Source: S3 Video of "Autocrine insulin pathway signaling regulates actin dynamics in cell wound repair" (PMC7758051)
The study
The authors use a laser to wound the cortex of early syncytial Drosophila embryos (nuclear cycle 4-6, one large cell with many nuclei), compare gene expression in wounded and unwounded embryos by microarray, and test selected genes by maternal RNAi knockdown.

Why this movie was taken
To compare a control with seven knockdowns of genes picked from the microarray. All embryos express sGMCA, a GFP-tagged actin-binding piece of moesin (greyscale, brighter means more F-actin). Panels: A control (driver and reporter, no RNAi), B ImpL2, C Egfr, D Gp150, E Inx3, F Thor, G jbug, H nullo. Under each image is a smoothed intensity profile (arbitrary units) across the wound area, 10 pixels wide, grey band 95% CI; axis ranges differ between panels and times. Confocal xy images. The first frame is unwounded (UW); later frames give seconds after wounding, every 30 s to 15 min, then every 60 s, ending at 1800 s. The laser target was about 16 x 15.5 µm; no scale bar is printed. Dots in a grid within the wound can be laser marks on the vitelline membrane.

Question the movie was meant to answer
How does cortical actin change over time after a laser wound, and does this differ between control and each knockdown?

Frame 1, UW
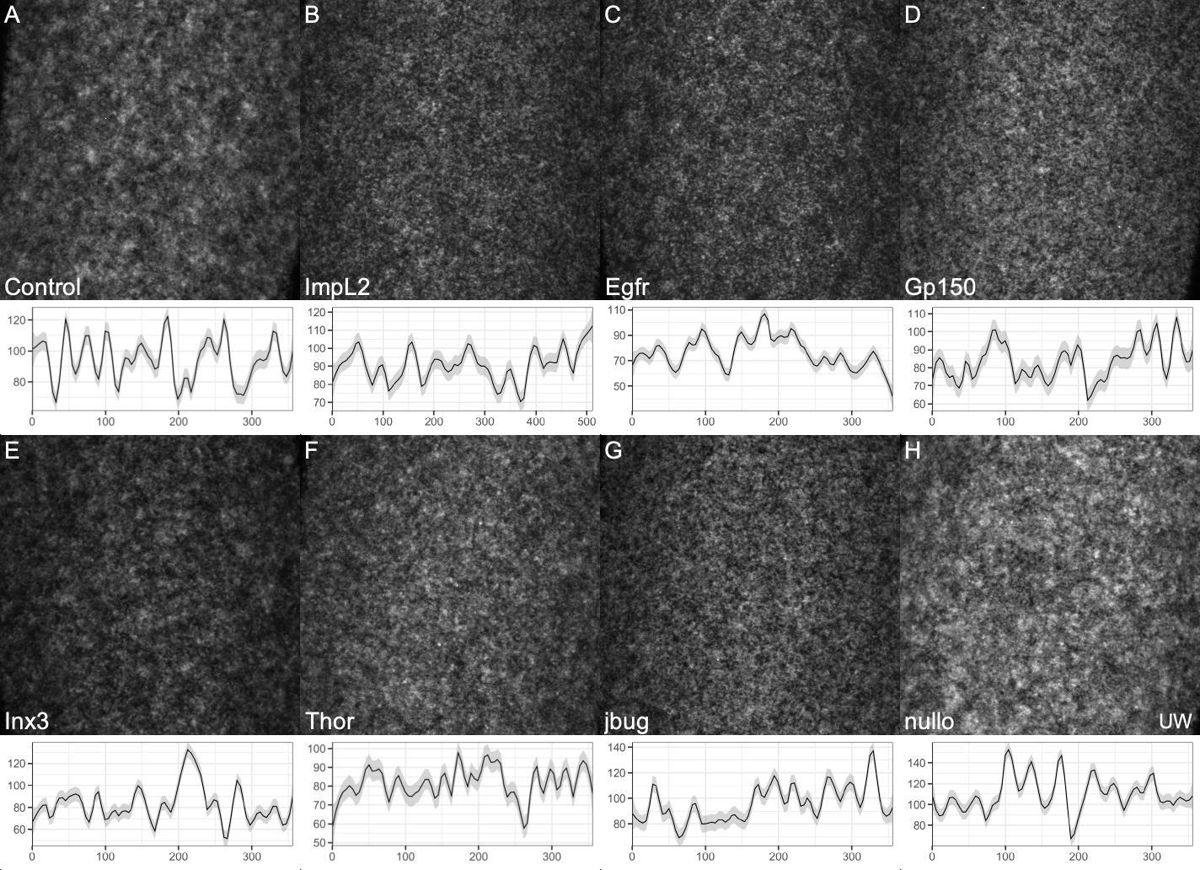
The cortex of each embryo is at rest: a thin F-actin meshwork lies under the plasma membrane of one giant cell whose nuclei share a common cytoplasm. The sGMCA reporter binds actin filaments through its moesin fragment, and it shows a fine mottled network in all eight embryos, probably cortical filaments plus actin-rich surface projections. No hole, ring or organised enrichment is present. The profiles fluctuate irregularly, mostly between about 60 and 140 units, without the central trough or paired peaks a wound should produce.

From other work, breaking this cortex lets calcium in, vesicles help plug the membrane, and Rho-family GTPases organise actin and myosin into a ring that closes the hole before the cortex is remodelled. The knockdowns ask which gene products support this: ImpL2 and Thor are linked to insulin signalling, Egfr is a receptor, Gp150 a transmembrane protein, Inx3 a gap-junction innexin, jbug a filamin-type actin crosslinker, and nullo a regulator of cortical actin during cellularization.

All seven knockdowns still assemble a continuous cortex. Control and nullo look coarser, and nullo brighter, but cell-cycle phase, focal depth or reporter level could explain that in single embryos. Dimmer flanks probably reflect embryo curvature.

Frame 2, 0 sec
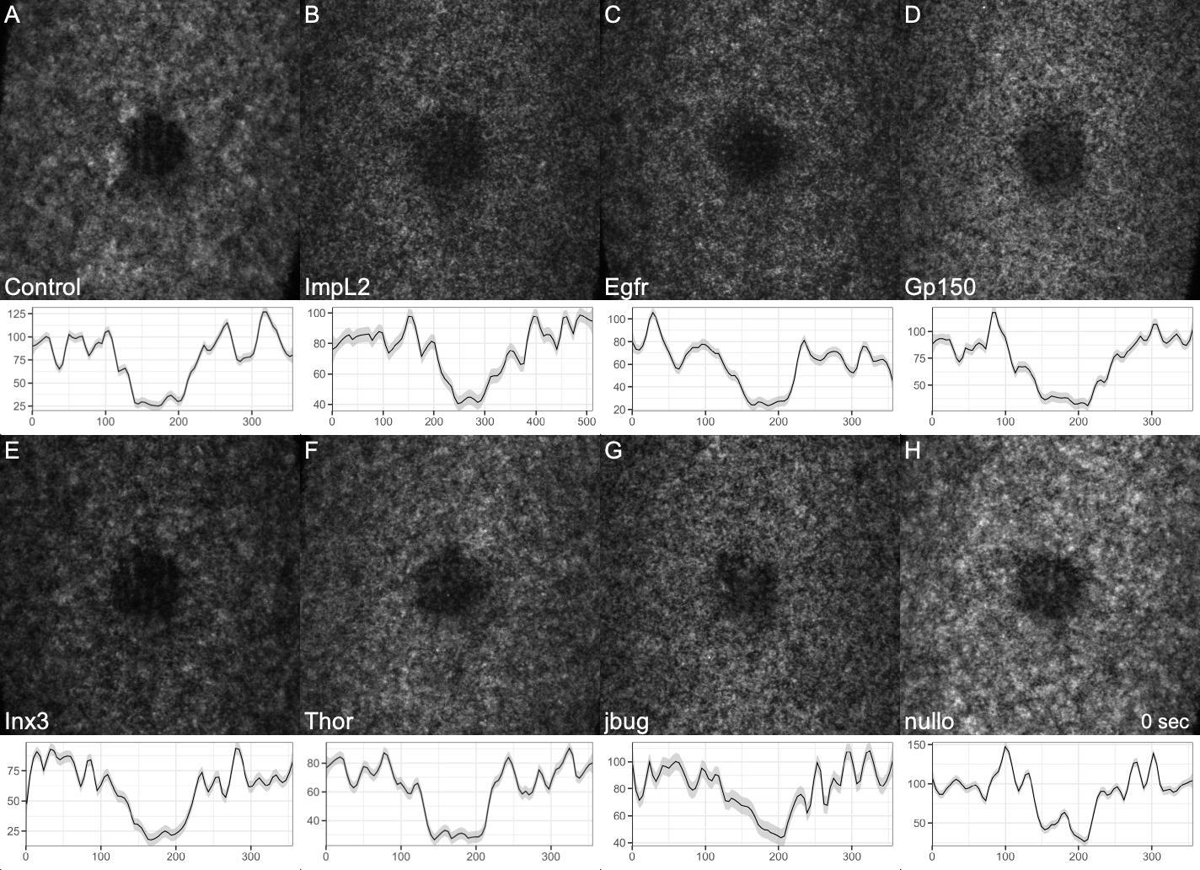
The laser has just broken the cortex of each embryo, and repair has not visibly begun. The F-actin meshwork is lost or disrupted in one compact patch in all eight: sGMCA falls from roughly 70-100 units around the wound to about 20-45 inside it. Bleaching of the GFP could add to this loss, so expansion of the hole or actin build-up at its rim will be the better sign of real damage.

The troughs have sloping sides with no paired peaks at the rim, so no actin ring has formed. The mottled cortex beyond the wound looks much as before. Calcium entry and membrane plugging have probably started, but sGMCA cannot report them.

The knockdowns begin with broadly similar wounds. jbug keeps some signal inside one side of its wound and has a lopsided trough, and nullo has a small central rise. Uneven ablation, surviving cortex or laser marks on the vitelline membrane could explain these, so they are not yet repair phenotypes.

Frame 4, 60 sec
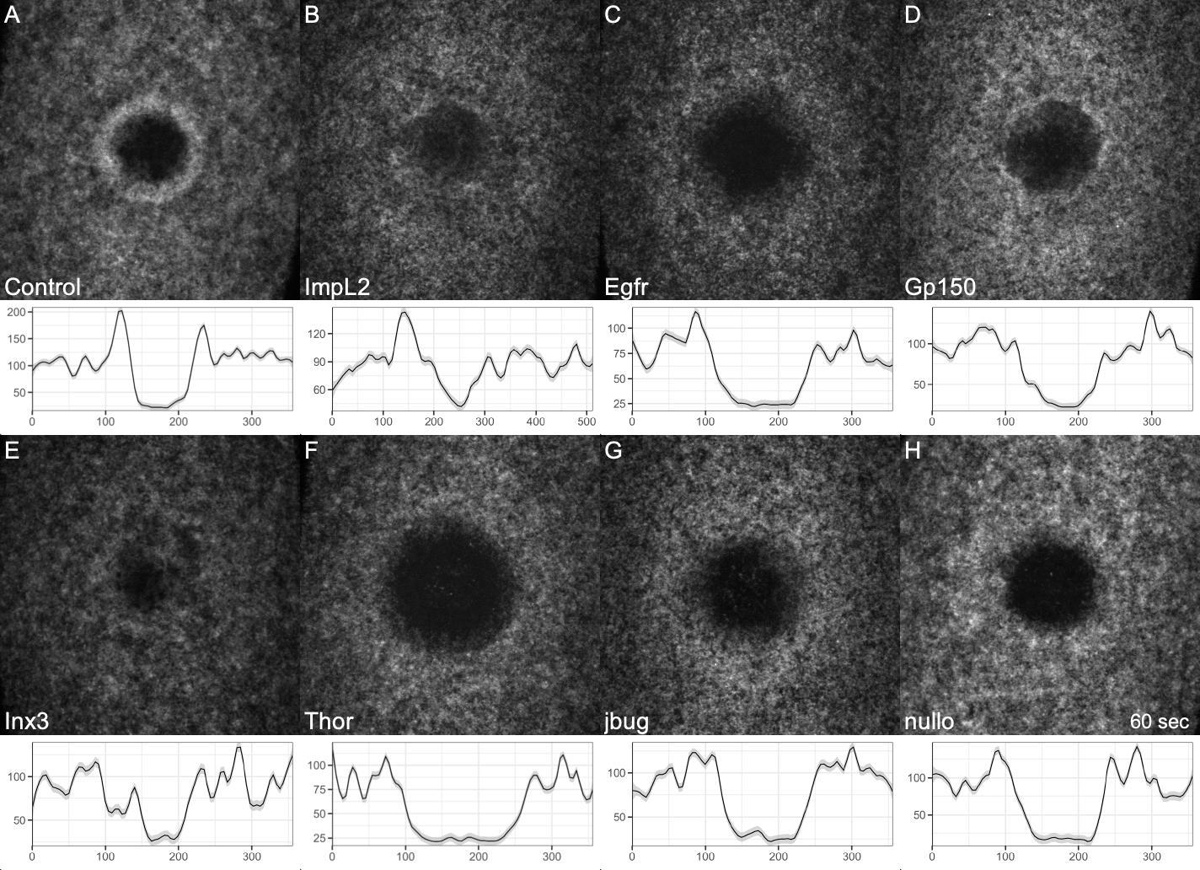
The embryos have all recoiled from the cut, and by 60 s only some cortices are pulling back. All eight holes widen by 30 s, the control by about a sixth in diameter. This confirms real cortical damage rather than bleaching alone and probably reflects a tensed cortex retracting before its rim can resist. Some expansion is normal: control wounds in other work reach about 1.7 times their initial area (PMC10036328).

The control has already reversed this. Its hole is back near its starting width, and F-actin is concentrating in a continuous ring, with rim peaks near 175-200 units over a flanking cortex of about 110. Local Rho-family GTPase signalling probably drives this, through new assembly, inward flow of existing filaments, or both.

Thor keeps expanding to nearly twice its initial diameter, Egfr and jbug to about one and a half times or more, and nullo least, all without a ring. Gp150, ImpL2 and Inx3 were widest at 30 s and are narrowing, Gp150 with patchy rim enrichment, the other two as patchy actin returns or focus shifts. The central signal in jbug and nullo has largely gone, suggesting damaged cortex rather than fixed vitelline marks. Single embryos cannot yet establish gene-specific defects.

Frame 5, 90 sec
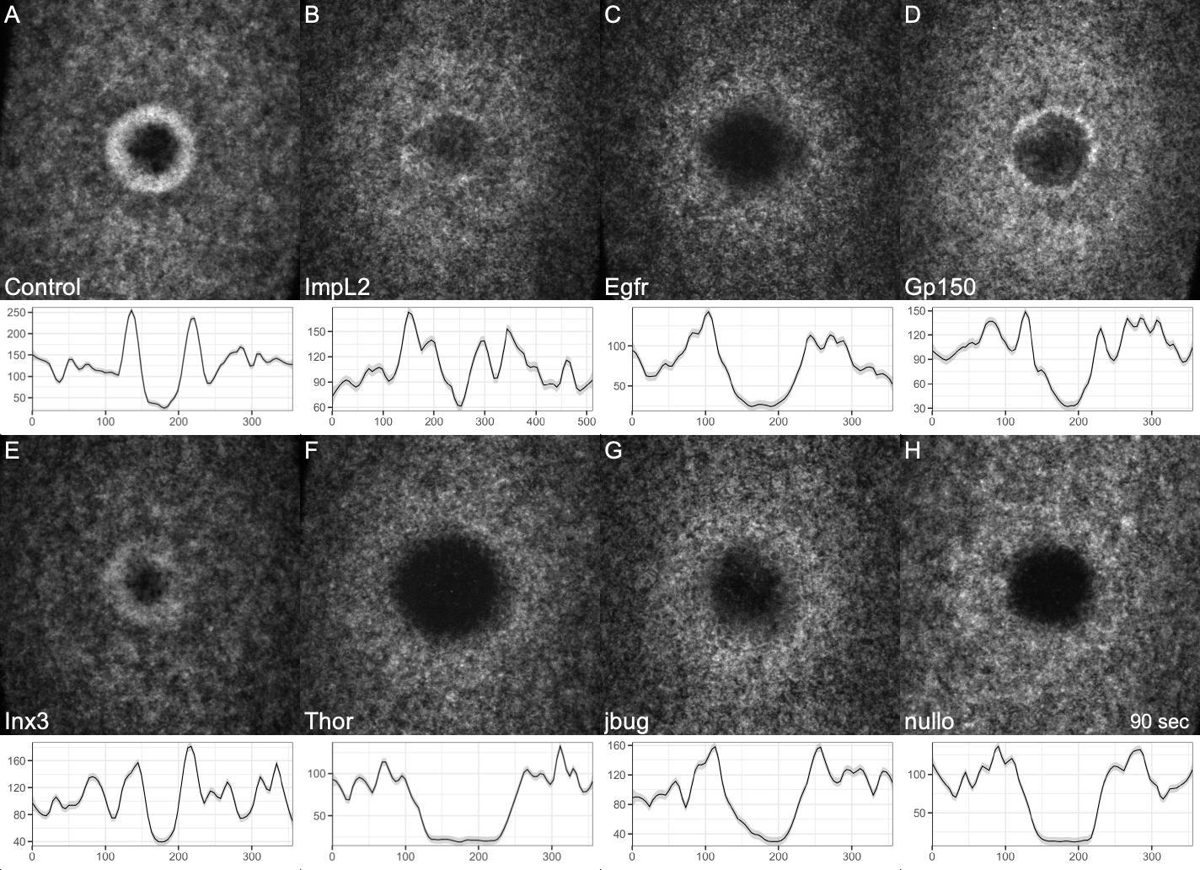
The control cortex has moved from assembling its actin ring to closing the hole with it. The rim peaks climb to about 235-250 units and the distance between them falls by roughly a quarter. Actomyosin contraction, actin turnover at the inner edge, or both could drive this.

The response also reaches far outside the rim. Cortex well beyond the wound edge is now about 30-50% brighter than at 0 s in every embryo except nullo, while more distant cortex gains much less. This fits the actin halo that normally surrounds the ring, a zone where Rac also accumulates (PMC10036328), and probably reflects filaments recruited toward the wound, although the frames do not track flow.

Inx3 now builds a fainter, more diffuse ring around a small hole, so its rim response looks delayed rather than absent. Gp150 strengthens a thin, uneven rim, and its hole shrinks. ImpL2 gains only patchy actin at its edge.

Expansion has stopped in the wider wounds. Egfr and jbug narrow within a halo but without a focused ring, whereas Thor and nullo shrink less and also lack one. Elastic recovery or diffuse cortical contraction may begin closure there.

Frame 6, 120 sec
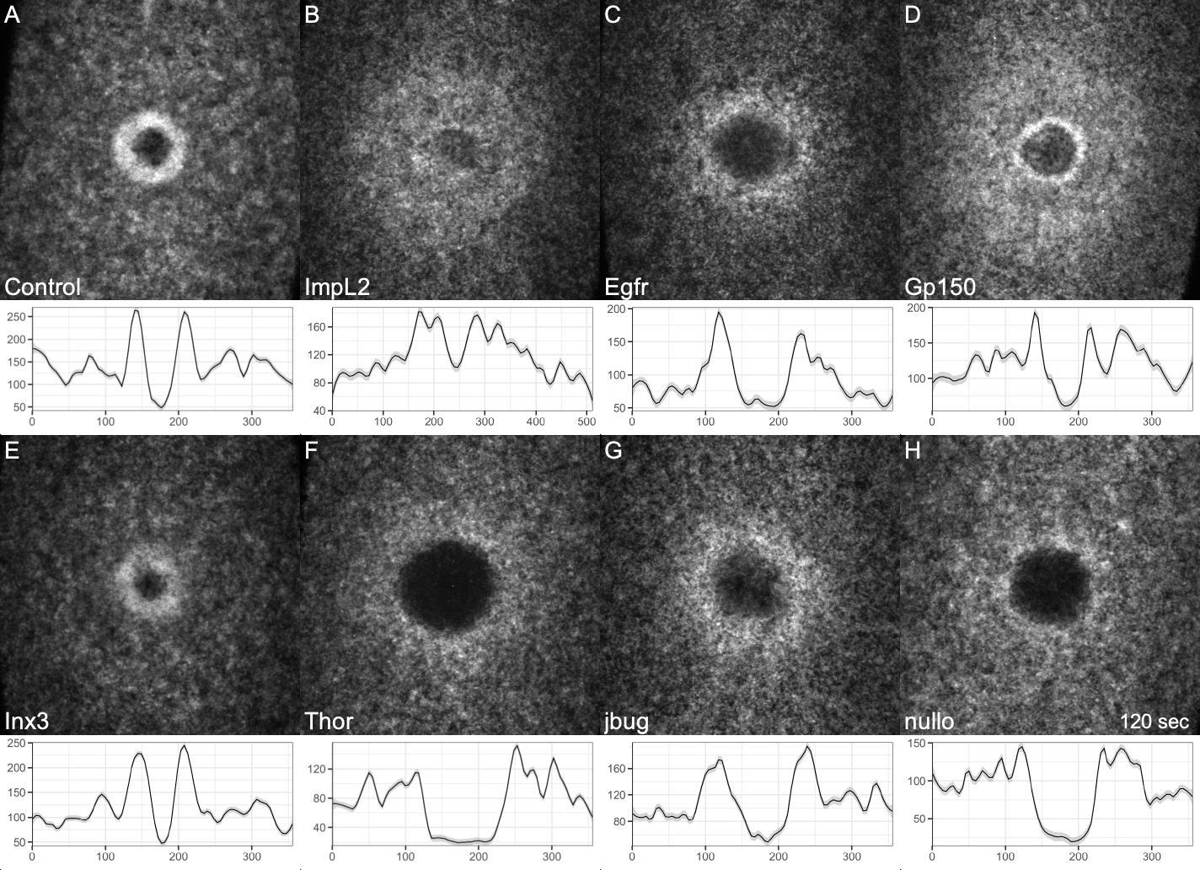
Actin assembly is now concentrating at the wound edge in most embryos, so several knockdowns look slow to build a ring rather than unable to. Inx3 changes most: its rim rises from about 155-180 to 230-245 units, nearly matching the control. Gp150's patchy rim becomes a continuous thin ring, and the distance between its peaks falls by about a quarter. In Egfr and jbug, the broad halo condenses toward the edge as the hole narrows, consistent with inward cortical flow, local assembly or both.

The control ring keeps closing, its peaks about a quarter closer. Those peaks have reached the top of the display range, so further actin gain in the ring can no longer be judged from their height.

Thor and nullo lag, with wide holes, floors still near 20 units and only diffuse rim actin. ImpL2's central dip fills to about 100 units without a focused ring, so its cortex may be recovering by diffuse assembly or inflow. Floors also rise in control, Egfr, Gp150 and jbug, from new actin within the wound or a focal shift.

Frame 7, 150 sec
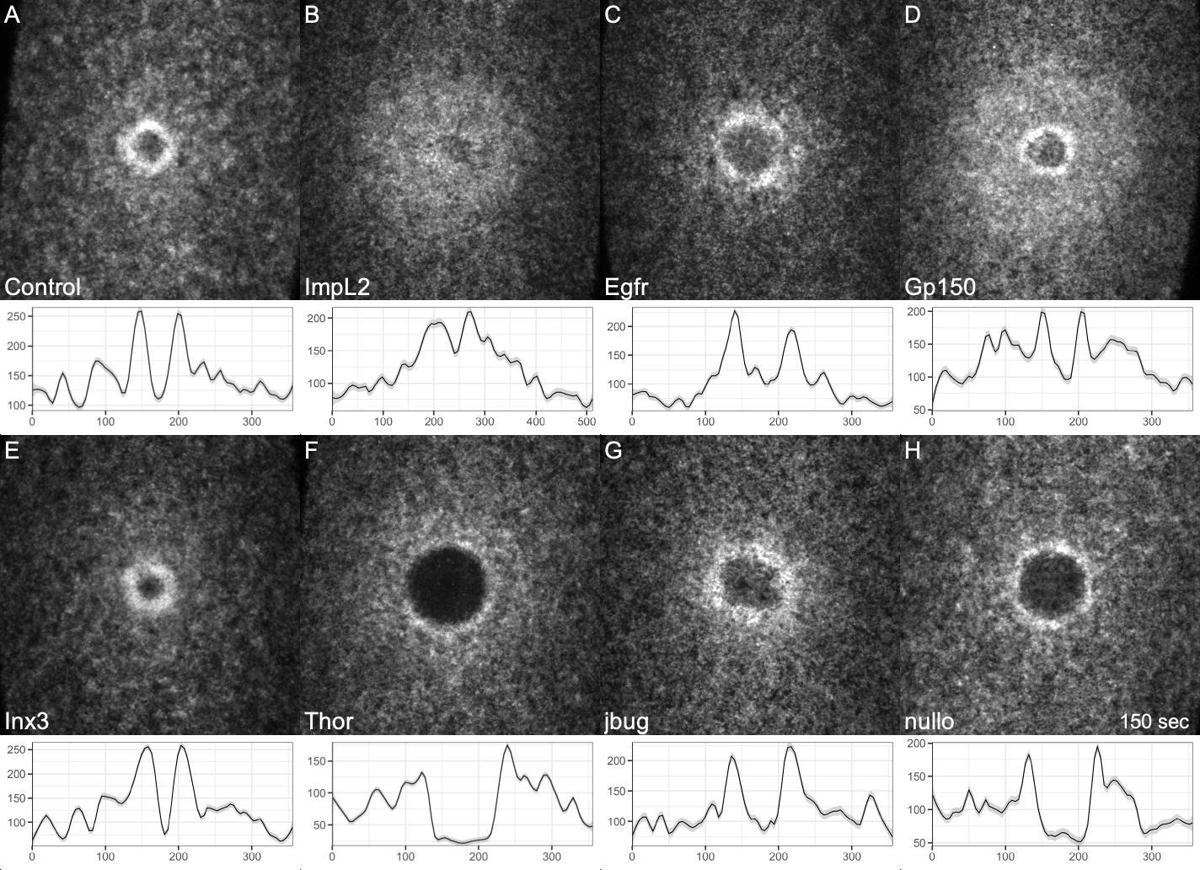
Closure now has two parts in most embryos: the actin ring draws inward, and F-actin returns to the wound interior. The control ring holds near 255-260 units while its peaks move about a fifth closer, and its floor doubles to about 110. That could be new cortex assembling across the plugged gap, although ring signal spreading into a small hole or a focal shift may contribute.

Egfr and jbug condense their halos into true rings of about 190-225 units and narrow by roughly a third, with floors near 95-100. Such sharpening fits contraction gathering filaments, local assembly, or both. Gp150 and Inx3 keep closing much like the control.

nullo now forms a thin, nearly continuous ring, its rim rising from about 145 to 185-195 units, so its ring is late rather than absent. Thor gains a faint rim, but its floor stays near 20, so its interior has not begun refilling. ImpL2's dip fills further, to about 150, within a broad actin mound, still without a focused ring.

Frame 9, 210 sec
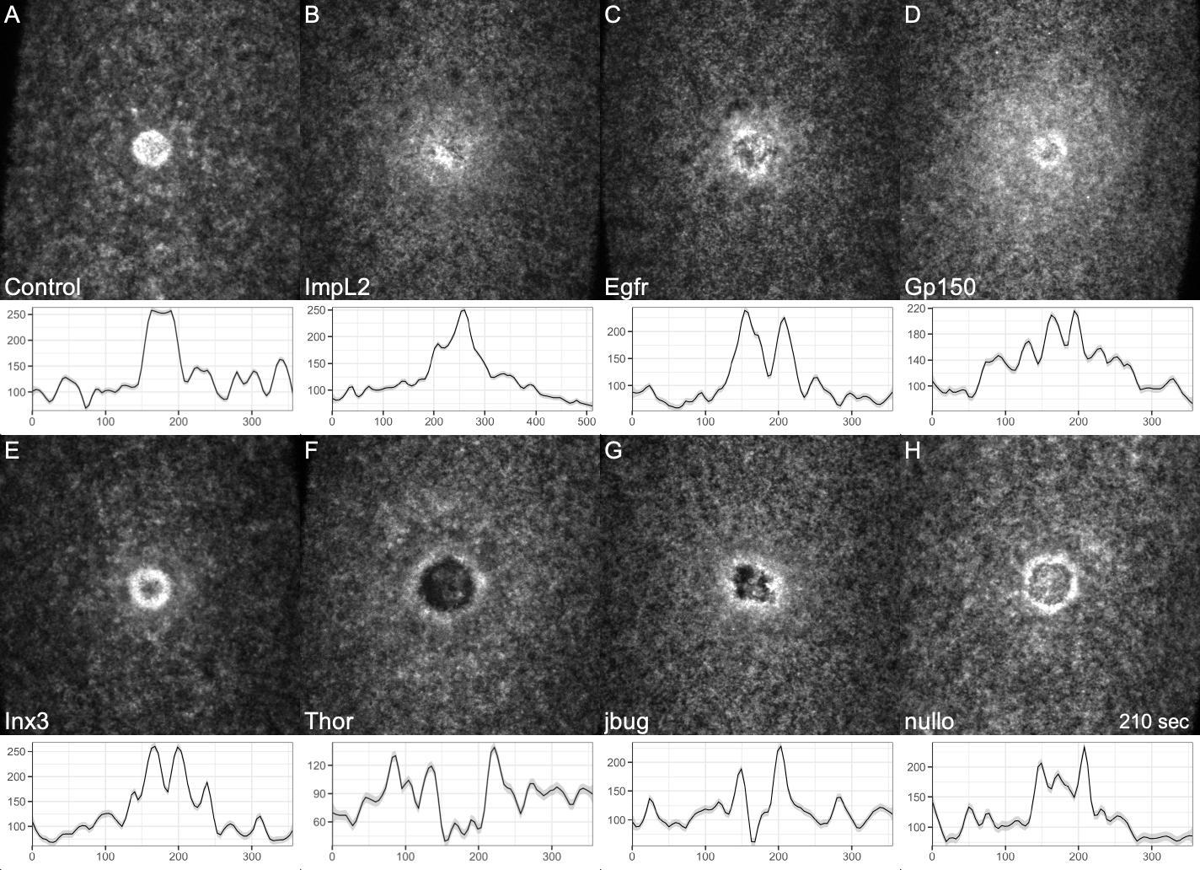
Control closure is nearly complete: its ring has collapsed into a small F-actin-filled disc with a flat profile top near 255. That ceiling is probably signal saturation, so the disc may hold more actin than it shows.

nullo shows that refilling need not wait for closure. Its ring stays wide, with peaks about a third closer, yet its interior rises from about 55 to 165-190, too broad to be rim signal spreading inward. New cortex is probably assembling across the plugged gap. Gp150 and Inx3 narrow by roughly 40% and 30% as their floors rise to about 160-170.

ImpL2's broad mound condenses into a central peak near 250, consistent with inward flow or local assembly without a clear ring stage. Egfr's ring tightens but turns ragged. jbug's hole narrows, yet dark gaps open inside and its floor drops to about 60, perhaps because weak new cortex tears, or focus shifts. Thor now closes in earnest, its rim drawing in by about a quarter to a third, and begins patchy refilling to 40-60 behind a still-weak rim.

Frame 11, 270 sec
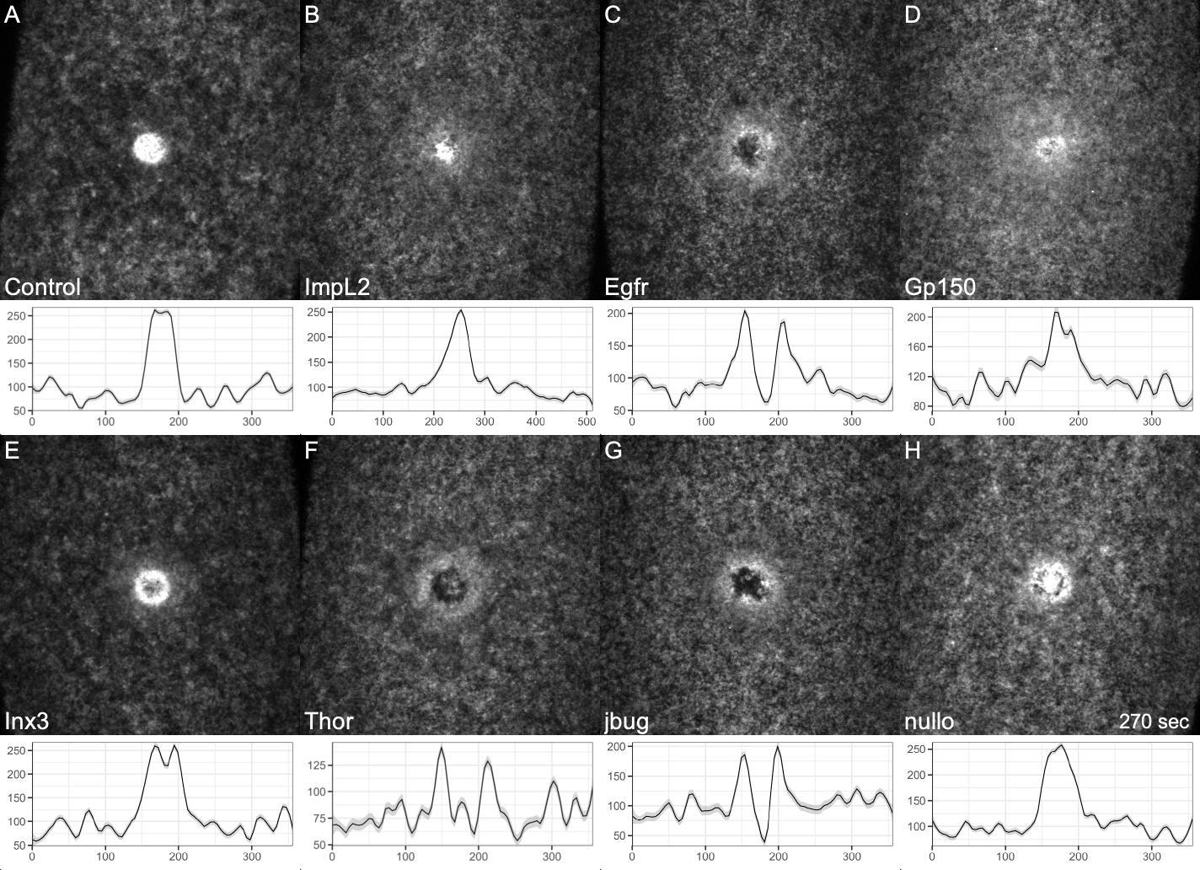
Repair now diverges: most wounds consolidate F-actin at the centre, but Egfr and jbug stall. Egfr's rim peaks stay about equally far apart while the rim falls from about 225-240 to 190-205 and the floor from about 120 to 60. jbug narrows only slightly, its ragged floor dropping further to about 40. Closure therefore needs more than a bright rim. New interior actin may be torn or disassembled faster than it forms, although a focal shift could deepen both troughs.

The control disc tightens only slightly at its probably saturated ceiling, so inward movement is nearly finished. ImpL2's mound loses its shoulder and sharpens, and Gp150's twin peaks nearly merge, as the surrounding halos dim. That fits filaments gathering inward, or the halo turning over. Inx3's ring persists around a filling centre.

nullo's interior becomes one peak near 255, yet dark gaps separate core from rim, so contraction and refilling are poorly joined there. Thor catches up late: its peaks draw about a quarter closer and its floor reaches 65-90 without a stronger rim.

